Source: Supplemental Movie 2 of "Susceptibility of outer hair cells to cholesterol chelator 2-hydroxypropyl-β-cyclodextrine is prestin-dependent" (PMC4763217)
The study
The authors give the cholesterol-extracting compound 2-hydroxypropyl-β-cyclodextrin (HPβCD), a candidate drug for Niemann-Pick type C1 disease that is known to be ototoxic, to mice with and without prestin, the motor protein of cochlear outer hair cells, and to their isolated tissue, to ask whether prestin matters for its effects.

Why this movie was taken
It follows an organ of Corti dissected from a mouse and placed in a glass-bottom dish, with HPβCD added to 10 mM at t = 0. Genotype is most likely wild type, judged from file order; a companion movie shows prestin-knockout tissue under the same conditions, and the file itself carries no genotype label. Single greyscale panel, apparently transmitted light; no fluorescent marker is mentioned. One frame every 4 s; the printed clock (min:s) runs from 00:12 to 11:20, so the moment of addition is not shown. Scale bar 25 µm.

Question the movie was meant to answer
Does the appearance of the cells in the explant, outer hair cells in particular, change during exposure to HPβCD, and if so how and when?

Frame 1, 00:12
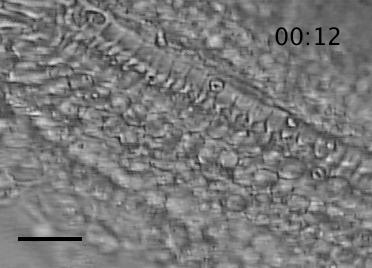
The organ of Corti is the sensory strip of the cochlea, where one row of inner hair cells reports sound to the nerve and, across the pillar cells, three rows of outer hair cells amplify it. Wild-type outer hair cells pack prestin densely into their lateral membrane, and its voltage-driven shape changes shorten and lengthen the cell. Cholesterol is known to tune prestin's voltage dependence. HPβCD pulls cholesterol out, so the experiment asks whether these cells withstand that loss with and without prestin. The explant carries no genotype label; the order of the study's recordings makes it more probably prestin-null than wild type. If so, its outer hair cells should be about 40% shorter than normal (PMC6062617) and, from work in living mice, less vulnerable to the drug (PMC6151916).

Twelve seconds after addition, the explant still holds its tissue architecture. Regularly spaced, parallel ribs form a long band that is probably the pillar-cell row, and a crowded mosaic of rounded and polygonal cell outlines lies along one flank. That flank is plausibly the outer hair cell side, with Deiters' and other supporting cells, but without a marker I cannot assign individual cells. A few small, refractile round bodies along the band may be blebs or debris from dissection, so they cannot be credited to the drug. I see no widespread swelling or lysis, making this a near-baseline state rather than a true pre-drug control.

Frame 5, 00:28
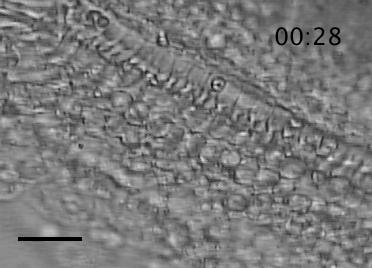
The explant's cells have not visibly responded in these first 28 seconds. The ribbed band keeps its regular spacing, and the rounded cells in the mosaic beside it keep their diameter and their neighbours; none swells, blebs or bursts. What does change is gradual and shared across the tissue: outlines sharpen in the mosaic, fade toward the loose outer edge, and one refractile body at the mosaic's margin dims. Cells at different depths would look like this if the tissue were settling or the focus drifting after the addition, so I do not read it as injury.

Quiet membranes need not mean intact cholesterol. In other cells, cyclodextrins at millimolar doses strip a fast-exchanging cholesterol pool within tens of seconds to minutes, and here the drug must also diffuse into the explant. Extraction has probably begun, but any loss so far is too small to breach the membrane or upset volume control visibly.

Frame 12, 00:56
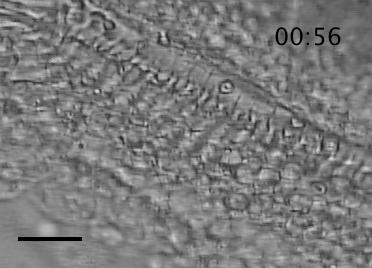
The explant still holds together at just under a minute, and its clearest event is a loose body travelling along the band. From 00:36 a ring-shaped body leaves the folded bodies at the band's upper end and covers about 16 µm toward the lower end by 00:56, close to 0.8 µm/s, changing from ring to smear to faint ring while the ribs beneath it stay put. Another refractile body farther along slides about 3–4 µm in the same direction, repeatedly showing a dark centre. Such travel cannot be a bleb inflating on a fixed cell; fluid, perhaps stirred by the addition, is probably carrying free cells, vesicles or fragments along this surface.

Many rounded cells deeper in the mosaic keep their width and neighbours, and the ribbed band keeps its spacing. Nearer the band, some round profiles lose their outlines, and by 00:44 an oblique, rod-like profile has appeared and then persists. This could be the flank of an outer hair cell or a supporting-cell process coming into view as the tissue settles; a cell changing shape is possible, but I cannot show it. Cholesterol loss still has no clear structural consequence.

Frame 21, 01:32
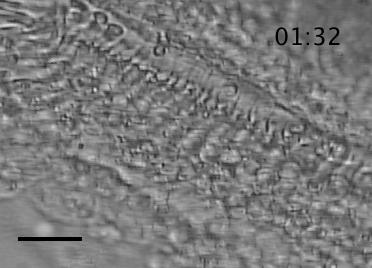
The explant's cells still show no lysis at 01:32, and the rounded profiles along the band behave as loose bodies rather than new blebs. The body that set out from the upper end slows, covers a last 7 µm or so, and comes to rest beside the border by about 01:20 as a small ring. The cup-shaped body near the lower end also slides about 3 µm, and the older refractile body a similar distance, all toward the lower end, as if drawn by one weak current. At the upper end, the folded outline opens into two smooth profiles about 5–8 µm across after 01:08; a bleb could look like this, but so could two loose bodies separating or turning. The older refractile body meanwhile fades to a partial ring, so depth of view changes too.

In the mosaic, rounded outlines fade and several parallel oblique profiles join the earlier rod. That makes one cell changing shape less likely: more probably, tilted hair-cell bodies or supporting-cell processes are coming into view. Many of the cells seen at the start can no longer be followed. The persistent ribs argue against general collapse.

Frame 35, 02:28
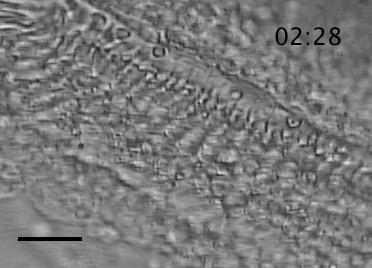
The explant's loose bodies stop sharing one direction, while the case for drug-induced blebbing along the band weakens. The cup-shaped body near the lower end, present since the first frame, reverses after about 01:36 and moves 3–4 µm toward the upper end. It turns as it goes: a flat profile at 01:32, a bar with paired bright edges by 01:48, then a ring about 5 µm across with a dark centre by 02:12, and a cup again at 02:28. A thin disc seen at changing angles would do this without any membrane being added. One of the upper-end pair still drifts about 3–4 µm toward the lower end and narrows from about 7 to 5 µm, its partner opens into an arc, and the body that had stopped by the border stays put.

In the mosaic, the oblique profiles now form a more extensive parallel series beside the ribs, strengthening the reading of tilted hair-cell bodies or supporting-cell processes coming into view. The ribs keep their spacing, so any cholesterol loss has not visibly disrupted the supporting framework. Few mosaic boundaries can be traced back to the first frame, so I cannot say they are intact.

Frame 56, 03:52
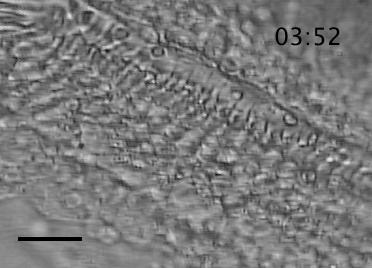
The explant's tissue has steadied nearly four minutes into exposure: the ribs hold their spacing, and the mosaic profiles now in view neither swell nor burst. If HPβCD is extracting cholesterol, as is likely, the membranes are still compensating, or the outer hair cells most at risk are not resolved here.

The clearest change is in one membrane-bound body near the band's lower end. It stays an irregular cup until about 03:24, then by 03:40 becomes a smooth oval about 5–6 µm long, having shifted roughly 2 µm along the band's border toward the upper end. The round body about 25 µm away barely changes, so a change of depth across the whole field cannot explain it alone. A loose body rolling or sliding against the border fits best; a tethered bleb rounding up is possible, but it does not clearly enlarge.

The border itself sharpens, and faint round profiles emerge beyond it, probably from slow settling of the tissue.

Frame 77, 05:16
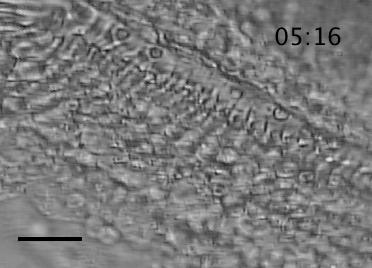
The explant's supporting framework holds past five minutes, and a second loose body sets off near the band's lower end. A small paired, looped outline there, easily taken for the last ribs, turns by 04:20–04:36 into a ring about 5 µm across, fades, and by 05:16 has shifted a few micrometres along the border toward the upper end. The compact bright spot and the rib edges next to it stay where they were. A body turning and lifting away explains this better than ribs breaking into vesicles, because nothing else in the row is lost. Several irregular bright profiles farther along the lower end also rearrange.

The first membrane-bound body travels about 4 µm along the border in the same direction, mostly by 04:36. It shows internal structure, looks rounder by 04:48, then presents as a cup again at 05:16 without clearly enlarging. The round body farther up the band hardly moves. Travel and reversible outline favour loose, turning bodies over growing blebs.

In the mosaic, no cell visibly swells or bursts, but no outer hair cell is identified, so damage to them could go undetected.

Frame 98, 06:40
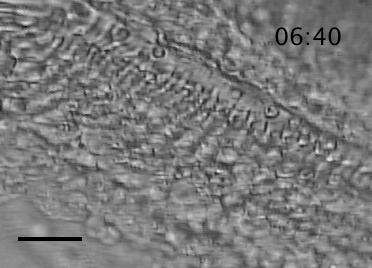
The explant's lower end now releases a file of loose bodies that follow one another along the border toward the upper end. The body that had turned from a loop into a ring brightens from 05:32 as a bar, tilts, and lies along the border as an elongated body by 06:28. A second, a few micrometres behind, closes up on it at about 0.2 µm/s. By 06:40 they have dimmed not because they vanish but because they turn: the leading one reopens as a faint ring at the same place, having moved 6–7 µm since 05:16. Bar to ring and back is how a thin disc looks as it tumbles, so red blood cells become a good candidate; fragments remain possible.

Rib edges persist beneath and between them at the row's usual spacing, so these bodies only overlie the framework.

The first membrane-bound body slides another 3–4 µm, rounding and showing a dark inclusion without clear enlargement, while the body farther up the band stays put. I see no swelling or lysis in the mosaic, so cholesterol loss has no demonstrable effect on outer hair cells here.

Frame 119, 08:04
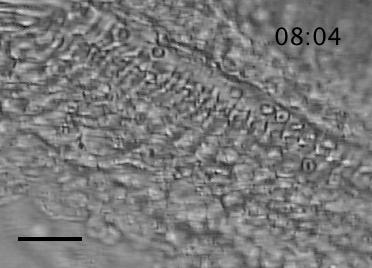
The explant's ribs hold at 08:04 while its loose bodies advance in single file. The second body, whose ring has gained a dark centre by 06:52, travels about 5 µm toward the upper end, alternating between ring and bar, and nearly abuts the first, which advances about 2 µm. A third gains about 4 µm, then hesitates as an elongated profile, and another ring lies behind it. One direction and one lane suggest fluid moving them along a shared channel or surface, rather than separate cells blebbing in place.

Their roughly 5–6 µm size, dark centre and turning between ring and bar suit red blood cells, loose from dissection or in a spiral capillary. Cell fragments remain possible.

In the mosaic below the last ribs, a faint outline becomes a clear oval with a dark central bar, and it too moves, about 4 µm toward the ribs. That motion makes local damage to a fixed cell unlikely and suits a similar loose body; nothing identifies it as an outer hair cell.

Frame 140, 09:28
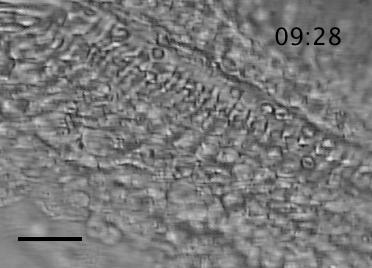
The explant's loose bodies queue at 09:28 instead of stopping altogether. The leading body stays put along the border and its follower gains only about 1 µm before the two touch, but the third body advances about 5 µm and closes up behind them by about 09:20. A fourth ring creeps 1–2 µm the same way. Motion toward the upper end therefore continues until bodies meet an obstacle: the leader is probably lodged against the border or the end of its channel.

The follower's centrally spotted ring flattens to an oval by about 08:44, opens again near 09:12, and is a compact oval at 09:28. The oval body in the mosaic keeps its size, about 5–6 µm, while its dark bar tilts back and forth and it moves about 1 µm nearer the ribs. Turning at constant size suits loose discs, perhaps red blood cells, though fragments or vesicles remain possible. At the band's upper end, a ring with a crossbar becomes clearer, so barred profiles are not confined to one site.

The ribs keep their spacing, and no identifiable hair cell swells or bursts.

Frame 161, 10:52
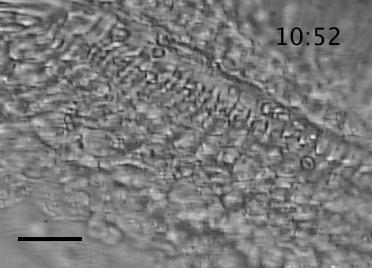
The explant's supporting framework outlasts the traffic over it: ribs along most of the row hold their spacing nearly eleven minutes in, and at the lower end several parallel ribs become clearer from about 10:12. They clear just as a bright body over that end moves off, so it had been covering them.

That body elongates at 10:12, is irregular by 10:36, and by 10:52 has travelled 5–6 µm toward the upper end as one continuous object. The ring ahead of it moves a similar distance, flattening from ring to bar from about 10:20; its apparent splitting into smaller profiles at 10:48–10:52 is more probably a turning disc than fragmentation. Both are following the earlier bodies, so the current in this lane persists while the group at the front remains lodged and only rearranges.

The barred oval in the mosaic keeps its size and place as its bar tilts.

Loose red blood cells or fragments remain plausible, but damaged cells cannot be excluded at this spot. No identifiable outer hair cell swells or bursts.

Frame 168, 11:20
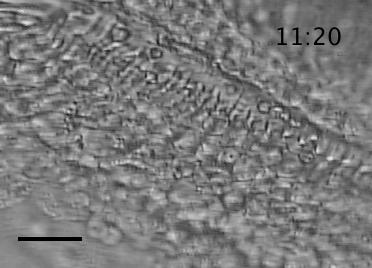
The explant ends its eleven minutes in HPβCD with its ribs in place and only loose bodies active. Along the border they now form a queue: the leader closes from an open cup into a ring without advancing by more than about 1 µm, its follower flattens into a bright, elongated body, and two more stand end-on behind as short bars. The bright body that had crossed the lowest ribs has stopped beside them. Bodies halting nose to tail, with no change in size, fit cells or fragments held up in one lane.

The barred oval in the mosaic shifts 2–3 µm toward the ribs and turns irregular, which fits a loose, turning body. A tiny dark particle appears at the rim of a round mosaic profile by 11:08 and slides over its middle by 11:20. Because it moves across an unchanged outline, it is more probably a speck drifting over the cell than an early internal injury.

Overall, no identifiable outer hair cell swells, shortens or bursts. Cholesterol extraction is probably well advanced, but its effects may be molecular, slower than this recording, or hidden in cells not resolved here.

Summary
In the organ of Corti, outer hair cells amplify sound using prestin in their lateral membrane, while pillar and Deiters' cells provide a stiff framework. HPβCD extracts cholesterol, so 10 mM should stress these membranes, although the movie does not measure extraction. The explant is unlabelled for genotype; the order of the study's recordings makes prestin-null more probable than wild type.

At 00:12 the explant shows a ribbed band, probably pillar cells, beside a mosaic of rounded and polygonal cells. The tissue settles in the first 90 seconds: many mosaic outlines fade and oblique profiles appear. Change then becomes slow, and many original cells cannot be followed.

The ribs persist along most of the band through 11:20; those at the lower end are partly covered by loose bodies and clearer when these leave. Bodies about 5–6 µm across first drift toward the lower end, one covering over 20 µm between 00:36 and 01:20. After about 01:36 those near the lower end move the other way in single file and queue by 09:28. I see no clear swelling or bursting.

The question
The movie answers only partly. The appearance changes most in the first 90 seconds, when all regions, including the far flank, shift and change together. A companion explant given the same dose also shifts most early, so settling is the likelier cause than drug injury. Ribs visible at 00:12, 05:16 and 11:20 argue against general collapse.

The companion, probably wild type, offers a useful contrast. Beside its pillar-like rods, several rounded profiles become compact and strongly refractile, some from about 02:20 and others after 05:00; no mosaic profile followed here reaches that state. That would fit prestin-null outer hair cells being less vulnerable, as reported in mice (PMC6151916). However, outer hair cells cannot be identified securely in either explant, and one dish of each, unlabelled genotypes and no vehicle control or pre-drug period prevent attributing the difference to prestin. The movie therefore demonstrates neither their death nor their survival.

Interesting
1. Bodies about 5–6 µm across move in one lane beside the border, turning from a dark-centred ring to a bar and back (06:28–08:44). Tumbling biconcave red blood cells fit well, perhaps in a spiral vessel or loose on the surface; shed fragments are the alternative. Confidence is high that they are loose, moderate for identity. Ter119 and endothelial labelling, with focal stacks, would test this.

2. The lower-end body that can be followed throughout reverses after about 01:36, and the bodies behind it later travel the same way, while one resting farther up stays put. Fluid stirred by the addition, followed by slow local backflow, could do this. Confidence is high for the reversal, low for its cause. Tracer beads and a vehicle addition would test it.

3. The ribbed framework outlasts much of the mosaic's visible pattern. If the ribs are pillar cells, their dense axial microtubules, counted in the thousands per cell in guinea pig (PMC3492263), could preserve shape despite membrane cholesterol loss. Confidence is moderate for persistence, low for mechanism. Tubulin and cholesterol probes, with vehicle controls and microtubule disruption, would test it.

